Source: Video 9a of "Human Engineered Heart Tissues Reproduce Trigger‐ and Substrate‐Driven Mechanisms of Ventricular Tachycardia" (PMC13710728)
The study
The authors build millimetre-scale tissues (about 4 mm long) from human iPSC-derived cardiomyocytes and cardiac fibroblasts in collagen, held between two pillars, and optically map voltage and calcium to ask whether they can model ventricular arrhythmia mechanisms.

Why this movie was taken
It shows one tissue (iPSC line 1; a companion movie shows line 2) in a model of acquired long-QT syndrome: low potassium and magnesium plus the hERG blocker E-4031 (500 nM), with field pacing at 1.0 or 1.5 Hz and blebbistatin to suppress contraction. Top: voltage signal from the dye RH-237, normalized 0-1, turbo colours (blue low, red high). Middle: phase of that signal, turbo colours. Outlines mark detected wavelets: white, kept; orange, excluded by size or duration criteria. Bottom: binary wavelet mask; phase singularities (PS) appear as circles when they meet the detection criterion. The wide ends of the tissue are its heads, joined by a shaft. Recorded at 1 ms and about 22 µm resolution; the printed clock runs from 0.001 to 6.041 s, with PS and wavelet counts. No scale bar.

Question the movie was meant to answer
How does electrical activation travel through the tissue under this condition, and how many wavelets and phase singularities are present, where and when?

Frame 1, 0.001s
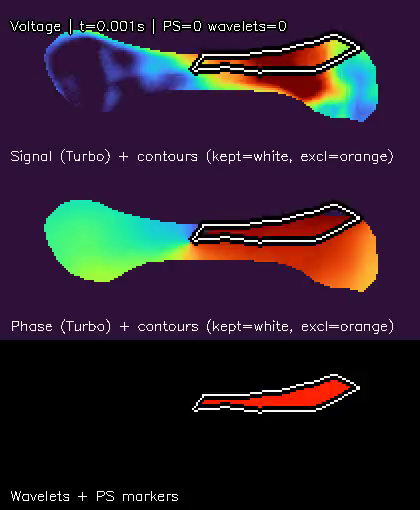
This tissue is a strip of human iPSC-derived cardiomyocytes and cardiac fibroblasts in collagen, with a head at each end joined by a shaft. Normally, sodium and calcium currents depolarize each myocyte, gap junctions pass the current to its neighbours, and potassium currents, including hERG-carried IKr, restore rest. Here E-4031 blocks hERG, while low potassium is known to weaken IKr and IK1 further. Repolarization should therefore slow, perhaps unevenly, favouring early afterdepolarizations and local block. The experiment asks whether activation still crosses as one orderly wave or breaks into wavelets and rotors. Blebbistatin suppresses contraction, so RH-237 changes should mainly report voltage.

As the recording opens, the tissue is electrically divided. Myocytes in the shaft and its junction with one head are strongly depolarized, the opposite head is near its minimum signal, and the outer part of the nearer head is intermediate. Phase agrees, with the heads at different points in the cycle and several phases converging mid-shaft. That convergence could be a site of block or incipient rotation, but no singularity is marked. One wavelet is outlined as kept although the counter reads zero, and phase is least reliable at the record's start. A single frame cannot give the direction of travel.

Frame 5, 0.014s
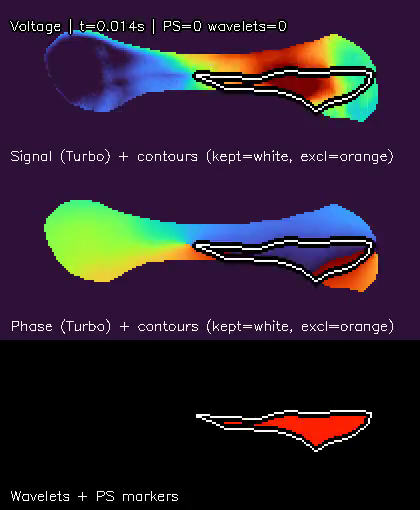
The phase sequence now runs crosswise in the shaft and the nearer head, from one long edge to the other, rather than travelling end to end. Myocytes along the first edge have lost some signal. The kept wavelet, which tracks this near-peak phase, crossed with it, its centre moving about 0.4 mm in 13 ms, roughly 3 cm/s. That would be slow for conduction: human iPSC-cardiomyocyte sheets paced at 1 Hz reach about 9 cm/s (PMC7844414). However, a peak-phase boundary partly reflects differences in action potential duration, and phase is poorly defined at the start of a record, so this need not be a wavefront.

The convergence point mid-shaft has barely moved, and successive phases still fan around it. Across it, the far head remains near minimum. This leaves pivoting around the shaft possible, perhaps beside a refractory or poorly coupled region, but 13 ms is far less than one cycle and cannot separate a pivot from block or from an unreliable phase estimate. No singularity is marked.

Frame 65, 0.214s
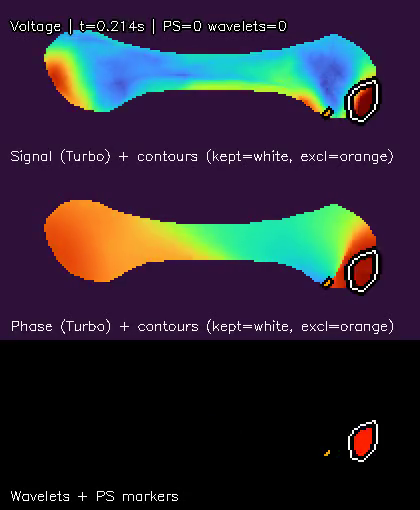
Activation now appears at the outer margins of both heads, while myocytes in the shaft between them have lost most of their signal. The near head's lower outer corner rises from about 0.15 s, and the far head's tip starts only about 30 ms later. Such near-simultaneous starts at opposite ends of the tissue, with low signal between, fit two sites of activation, possibly one shared field stimulus, better than one wave traversing the shaft. Each rise takes about 65-80 ms, slower than the roughly 20 ms seen in the authors' companion recording of a control tissue. Weak sodium current with calcium-current depolarization could explain this, although signal averaged through tissue depth or different filtering could contribute.

The shaft's signal meanwhile flips from one long edge to the other and back within one or two sampled frames, 13-30 ms. That is too quick for a contraction, and it reverses too freely for a wave, so vibration or recording noise is more likely and these bands are probably not wavefronts.

The mid-shaft phase convergence moved between the shaft's edges, then disappeared, which argues against activation pivoting there. No singularity is marked, and the counter remains zero despite a kept wavelet outline at the near head's corner.

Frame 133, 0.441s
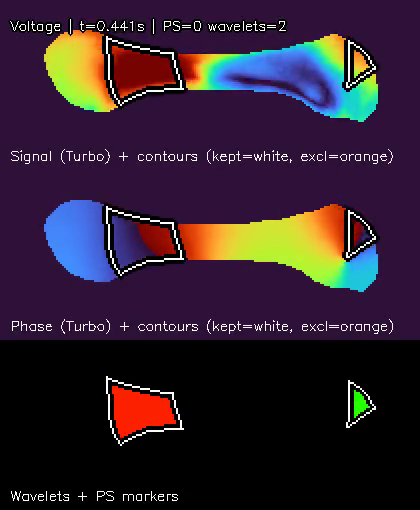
The far head has now set off a broad depolarization that creeps into the shaft. Its tip rises first, the whole head is near peak by about 0.32 s, and by 0.44 s the plateau sits at the head-shaft junction while the tip behind it partly repolarizes. The leading edge covers about 1.1 mm in 150 ms, under 1 cm/s. Human iPSC-cardiomyocyte sheets conduct at about 9 cm/s when paced at 1 Hz (PMC7844414), so this is probably slow calcium-driven spread through poorly excitable tissue, staggered timing of slow depolarizations, or a signal reshaped by filtering.

In the near head, the wavelet shifts from the lower outer corner along the margin to the upper one, and phases fan around a point beside it. That resembles a partial pivot, but no singularity is marked. The mid-shaft and inner near head stay low, so the two wavelets, now both counted, have not met. The shaft's crosswise band at 0.24-0.27 s came and went within a few tens of milliseconds, consistent with vibration or noise rather than conduction.

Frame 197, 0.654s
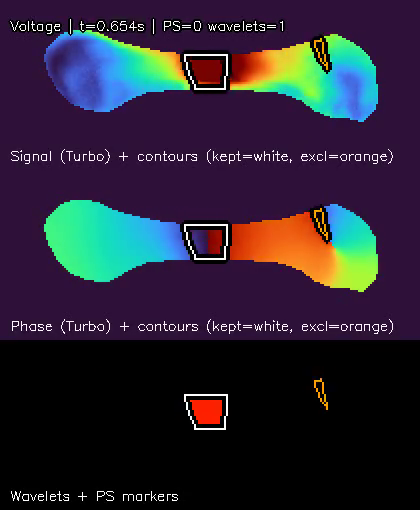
The far head's depolarization now travels the length of the shaft, so the mid-shaft was excitable after all, not permanently blocked. The peak reaches mid-shaft as the far head behind it falls to its minimum, roughly 0.3 s after its own peak. The kept wavelet moves about 0.5 mm in the first 107 ms but only about 0.2 mm in the next. The shaft therefore activates later and later, probably through weak coupling or incomplete recovery, although phase filtering could exaggerate the delay.

In the near head, the second wavelet has turned inward along the upper margin, narrowing until it is excluded. The count falls to one without the two meeting; tissue between them is still rising. Signal in this wavelet is only intermediate, so it may be a weak or failing response. Phases still wrap around the same point more than 0.2 s later, strengthening the partial-pivot reading. However, the detector marks no singularity, and neither a completed circuit nor re-excitation of the lower corner is visible yet.

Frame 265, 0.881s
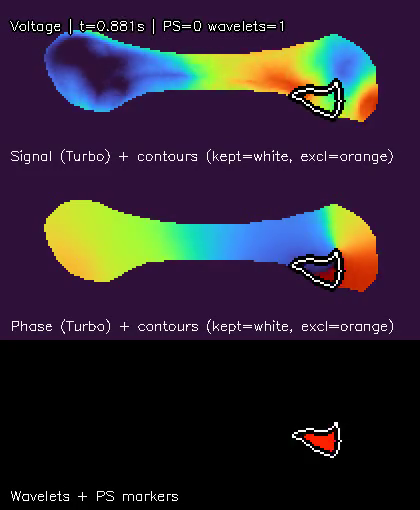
The depolarization from the far head crosses the rest of the shaft and enters the near head, reaching the upper side of its neck first and then turning down toward the lower margin. Its leading edge covers about 1.2 mm in 150 ms. This corrects my "later and later" reading, since the slowing was temporary. Signal in the wavelet drops to intermediate by the end, so the response is probably weakening where the tissue widens, through current-load mismatch or incomplete recovery.

The near head's lower outer corner depolarizes again by 0.84 s, before the wavelet gets there and with lower signal between them. That fits a separate activation better than simple arrival of this wave. It comes roughly 0.67 s after the corner's first rise, matching 1.5 Hz pacing, although slow reentry could share that period. Phases again wrap almost fully beside the wavelet, but the convergence point wandered to the margins in between, weakening the stable-pivot idea. PS stays at zero.

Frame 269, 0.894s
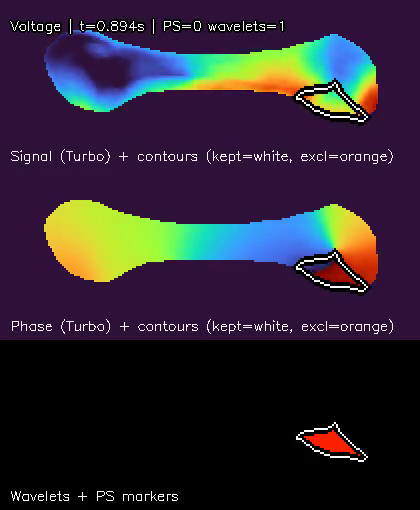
The wave from the far head has linked up with the near head's already depolarized lower outer corner. The kept wavelet's tip advances about 0.35 mm along the lower margin in 13 ms, nearly 3 cm/s and faster than its earlier progress. The corner was depolarized beforehand and the signal between rises only to intermediate, so this is probably two activations merging in phase rather than one front accelerating.

The wavelet now occupies the corner where one began near 0.21 s. With the earlier outer-margin and inward passages, the peak phase has traced a rough lap in about 0.68 s, and all phases still wrap around a nearly fixed point at the wavelet's apex. That fits slow reentry, but the lap was relayed by the far-head wave, the corner fired before that wave arrived, and the interval matches 1.5 Hz pacing. PS remains zero. The far head's lower margin is beginning to rise again. The shaft's brief brightening along its lower edge is probably vibration or recording noise.

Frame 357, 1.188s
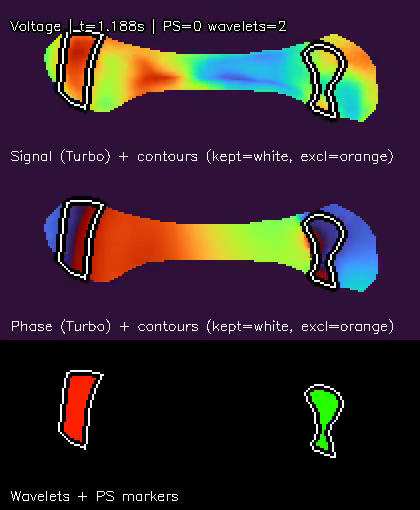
Both heads repeat the pattern of the first cycle. In the near head, peak phase climbs from the lower outer corner along the outer margin, reaches the upper corner by about 1.1 s, then turns inward, while the lower corner repolarizes. The upper-corner passage recurs about 0.67 s after the last one, still matching 1.5 Hz pacing as well as slow reentry. The phase convergence stayed within about 0.3 mm from 0.80 to 1.09 s, then drifted toward the neck and was lost as the wavelet stretched across it. A turn of activation was therefore organized but brief, without a lasting core, and PS stays at zero.

The far head depolarizes separately from its tip, starting at about 0.96 s. That is 0.13 s behind the near head's corner, against about 0.03 s in the first cycle, so the two ends are slipping out of step. Its wavelet advances only about 0.3 mm in 94 ms. The two kept wavelets now face each other across a largely repolarized shaft and may collide or block there. High signal at the far head-shaft junction precedes its wavelet, perhaps early depolarization.

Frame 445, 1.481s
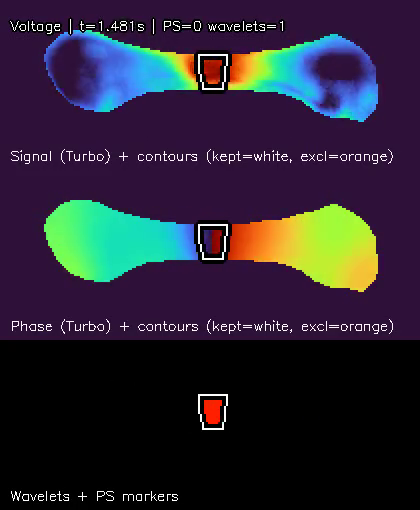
The far head's second depolarization has passed through the head and now fills only the mid-shaft, while both heads lie near minimum signal. It moved at two speeds. By 1.24 s the inner head and junction peaked almost together, the leading edge jumping about 0.8 mm in 53 ms. From 1.33 to 1.48 s the wavelet crept only about 0.3 mm, roughly 0.2 cm/s. I suspect near-synchronous depolarization where coupling is good, then delayed recruitment of poorly recovered shaft myocytes, though phase filtering could sharpen the contrast. The early junction signal I noted was part of this broad rise.

The near head's wavelet shrank to its lower neck margin and was excluded by 1.33 s, so the collision I raised did not occur. Its phase convergence disappeared, leaving a smooth end-to-end gradient, which further weakens reentry. PS stays at zero. The mid-shaft peak follows the last by about 0.8 s, longer than the near head's 0.67 s, hinting that far-head activation or conduction is not locked to that rhythm.

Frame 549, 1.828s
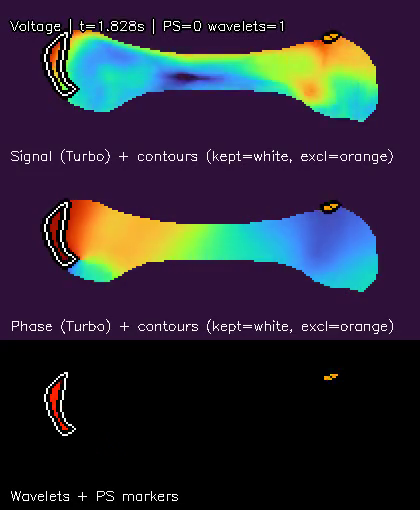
The far head's second wave finally reaches the near head and ends there by merging with a locally started depolarization. It leaves the mid-shaft faster than it crept in, covering roughly half a millimetre or more between 1.53 and 1.65 s. Meanwhile, the near head's lower corner is already rising at 1.53 s with low signal ahead of the wave, again about 0.67 s after its last rise. By 1.71 s one wavelet spans almost the whole head, then shrinks to an excluded remnant. Two fronts meeting exhausted the excitable tissue, probably, and this time no turn along the margin follows, further weakening reentry.

The far head restarts separately, across a repolarized mid-shaft, about 0.75 s after its last activation. It now starts about 0.21 s behind the near head's corner, after lags of about 0.03 and 0.13 s, and it depolarizes less strongly than before. A region recovering too slowly to keep up with a shared rhythm would behave this way. Its lower margin rises weakly before the outer margin depolarizes more strongly. Phases wrap around the crescent's lower end, a possible brief pivot, but PS stays zero.

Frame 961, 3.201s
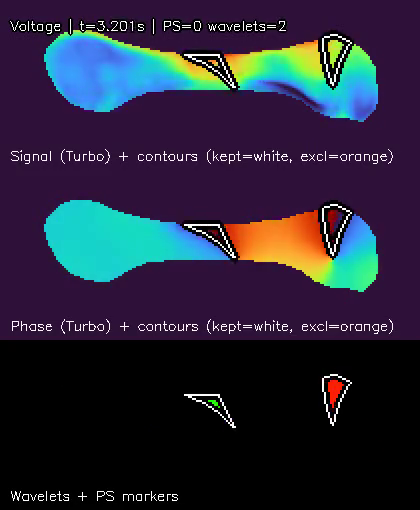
The far head misses a beat and then rejoins the near head's rhythm, without a sustained rotor. The near head's lower corner fires at about 2.15 and 2.82 s, still 0.67 s apart, and its peak phase passes the outer margin at about 2.43 and 3.09 s. The far head does not answer the 2.15 s beat: its wave merges with near-head activation at 2.53 s, and the head rests near minimum until 2.76 s. It then starts at 2.84 s, only about 20 ms after the corner. The distant ends firing almost together after a skipped beat suggests one shared stimulus that the far head failed to follow once, rather than two independent sources. Its neck and tip rise together and the whole head is strongly depolarized by 2.93 s, unlike the earlier tip-first creep, probably because the rest let sodium and calcium channels recover.

As that large wavelet breaks up at 3.01-3.03 s, three wavelets are counted: far head, head-shaft junction and near-head margin. The junction wavelet then slows mid-shaft, gaining only about 0.2 mm in 0.2 s.

The near head's inward turn has returned, and phases wrap around its wavelet's lower apex. However, no wavelet remained at 2.76 s, which argues against continuous reentry. PS is zero.

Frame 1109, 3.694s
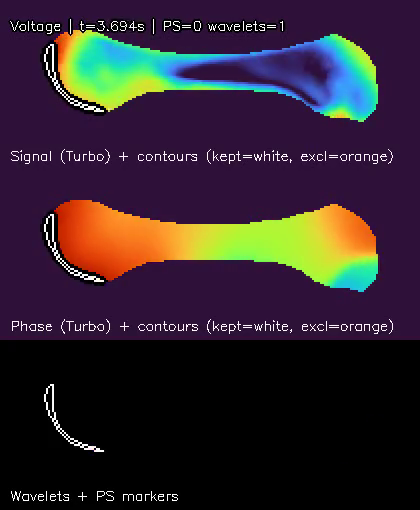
The far head's slow wave and the near head's inward-turning activation have met, and the junction then fell quiet. At 3.28 s both wavelets were narrow. By 3.32 s one wavelet spanned the near half of the shaft and the neck, too abruptly for creeping conduction, so the tissue between them was probably already depolarizing almost together.

Peak phase then shrank to the lower neck margin and reappeared in the near head's lower outer corner by 3.53 s. The corner itself had begun to rise at about 3.48 s, still on its 0.67 s schedule and strongly, with the wavelet still beside it, which favours local triggering over a turn in from the neck. Peak phase has not yet climbed the outer margin: the wavelet shrank to an excluded remnant, leaving no counted wavelet at 3.61 s, and the upper corner is still only rising. Slow recovery could delay it. The gap in wavelets weakens continuous reentry further; phase convergence wandered, and PS stays zero.

The far head now depolarizes from its outer margin across a low-signal shaft, restoring the tip-first pattern after the earlier whole-head activation. It starts about 0.1 s behind the near head's corner, so it has begun to lag again.

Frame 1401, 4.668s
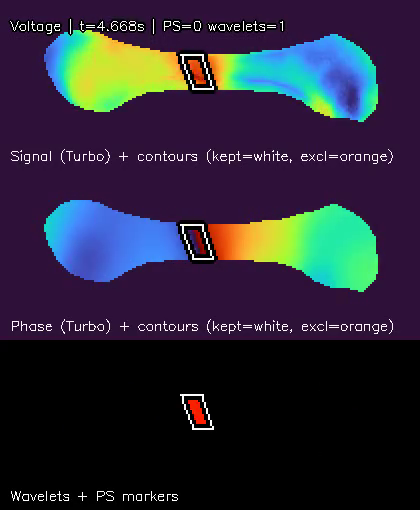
The tissue repeats its two-ended pattern, with far-head waves travelling toward the near head and no rotor detected. By 3.85 s the near head's delayed outer part has passed peak phase and a weaker wavelet turns into the neck. It vanishes before meeting the far-head wave. That wave advances about 0.4 mm in 160 ms mid-shaft, then about 1 mm in the next 174 ms to the neck.

Meanwhile, the near head's lower corner depolarizes again from about 4.15 s, still on its 0.67 s rhythm. By 4.24 s the two activations have joined in one wavelet, which spreads through the upper head and is gone by 4.47 s. Phases no longer wrap around it in a lasting way, again fitting collision over reentry.

The far head restarts at about 4.30 s, 0.7 s after its last activation and 0.15 s behind the corner, a longer lag than the beat before, and it depolarizes less strongly. It activates at its outer margin and shaft junction with lower signal between, suggesting separate or uneven recruitment, before one wavelet briefly covers the whole head at 4.57 s. Inner-head myocytes stay fairly depolarized behind the resulting mid-shaft wavelet, consistent with slow repolarization under hERG block. PS remains zero.

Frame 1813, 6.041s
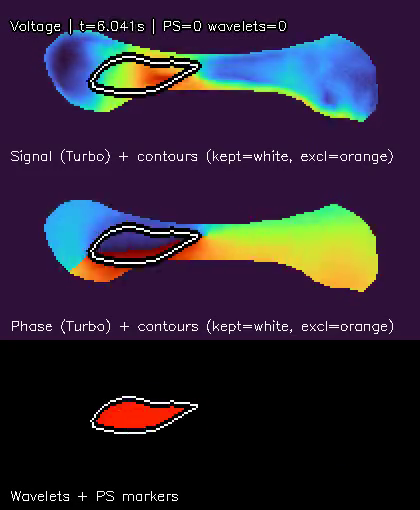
The near head keeps its steady rhythm to the end, while the far head falls behind and then appears to miss another beat, with no rotor detected. The far head's outer margin starts at about 5.06 s, more than 0.2 s behind the near head's corner, as the near head's inward turn dwindles at the lower neck. By 5.27 s the far head-shaft junction is strongly depolarized but the tissue between is lower, so recruitment is uneven. The wavelet then divides, leaving a weak remnant in the head while its shaft part creeps about 0.6 mm in 310 ms. The near head's lower corner fires from 5.47 s, before this wave arrives. By 5.79 s one strong wavelet fills the near head's inner part; the last has gone by 5.87 s, fitting merging and extinction.

The far head's outer margin does not answer the 5.47 s beat and is still near minimum at 6.04 s, although its shaft junction depolarizes from about 5.98 s, so its site of earliest activation varies. The final phase convergence is unmarked and unreliable at the record's end. Across the record the count ranged from zero to three, and no PS appeared: slow, dissociated activation, probably from impaired recovery, though filtering remains a possible contributor.

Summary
Human iPSC-cardiomyocytes in this tissue pass depolarization through gap junctions, while hERG block should delay their recovery. Over 6 s the near head's lower corner fires nine times, from 0.15 to 5.47 s, within about 20 ms of a steady 0.667 s rhythm, which is 1.5 Hz. Its peak phase often climbs the outer margin and turns inward (0.2-0.65 s, 0.84-1.19 s, 2.9-3.3 s), resembling a partial pivot.

The outer far head activates only seven times, starting near 0.18, 0.96, 1.71, 2.84, 3.60, 4.30 and 5.06 s, with the longest complete gap about 1.13 s. Far-head waves slow or creep mid-shaft, then reach the neck (about 0.88, 1.71, 2.53, 3.32, 4.24, 5.0 and 5.79 s), where they usually merge with near-head depolarization and disappear. Impaired recovery and weak coupling probably explain the slow, uneven spread, but filtering may contribute, and phase is unreliable at the record's ends. Brief edge-to-edge flips of the shaft's signal are too fast, and too loosely related to the beat, to be waves or contraction.

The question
The movie answers much of it. Activation starts at both heads and spreads mainly from far head to near head, with merging at the neck. In the 454 evenly spaced frames checked, the counter reads one wavelet in 59%, two in 29%, none in 12%, and three only at 3.01-3.03 s (far head, head-shaft junction, near-head margin). Two are typical while a far-head or shaft wave and a near-head wave coexist (0.36-0.63, 1.07-1.21, 2.37-2.51, 3.04-3.29, 3.77-3.92, 5.56-5.72 s). None are counted before 0.25 s, at 2.68-2.87 s, at 3.59-3.68 s, or after 5.87 s, although kept wavelets are outlined at both ends of the record. PS is zero throughout. Phases do converge in the near head, in the same sense, for most of 0.27-1.16 s and 2.89-3.31 s, but the point drifts and lapses and never meets the detector's criterion. The companion movie of line 2 does show marked singularities, so the method can report them. The movie cannot show when or where stimuli arrive, or whether distant activations are conducted. In the companion control recording, the heads rise together, in about 20 ms, on every beat.

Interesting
First, the far head seems to follow the near head's 1.5 Hz rhythm in a Wenckebach-like way. It starts about 0.02, 0.13 and 0.22 s after successive beats of that rhythm, then misses one. It restarts almost in step, lags by about 0.01, 0.10, 0.14 and 0.23 s, then misses another. The first group is 4:3; the second appears to be 5:4, though the record ends before its next beat. An independent source would not be expected to pause and fall back into step. Fairly sure of the pattern, less of its cause: record stimulus timing, extend the recording and vary the rate.

Second, the far head weakens as it lags. Its outer signal peaks near 1.0, 0.83 and 0.64, then, after the pause, 1.0, 0.82, 0.57 and 0.59, with the strongest beats rising almost together across its width. The near head's corner shows no such staircase. Incomplete recovery of sodium or calcium channels, restored by the pause, could explain both findings. Moderately sure, since the strongest peaks reach the top of the display scale. Test with programmed pauses, calcium mapping and channel blockers.

Third, waves repeatedly slow mid-shaft, then speed up. Weak coupling or slow repolarization there is possible. Low confidence, because phase filtering could imitate it. Compare unfiltered activation times before and after E-4031, then stain connexin-43 and fibroblasts.

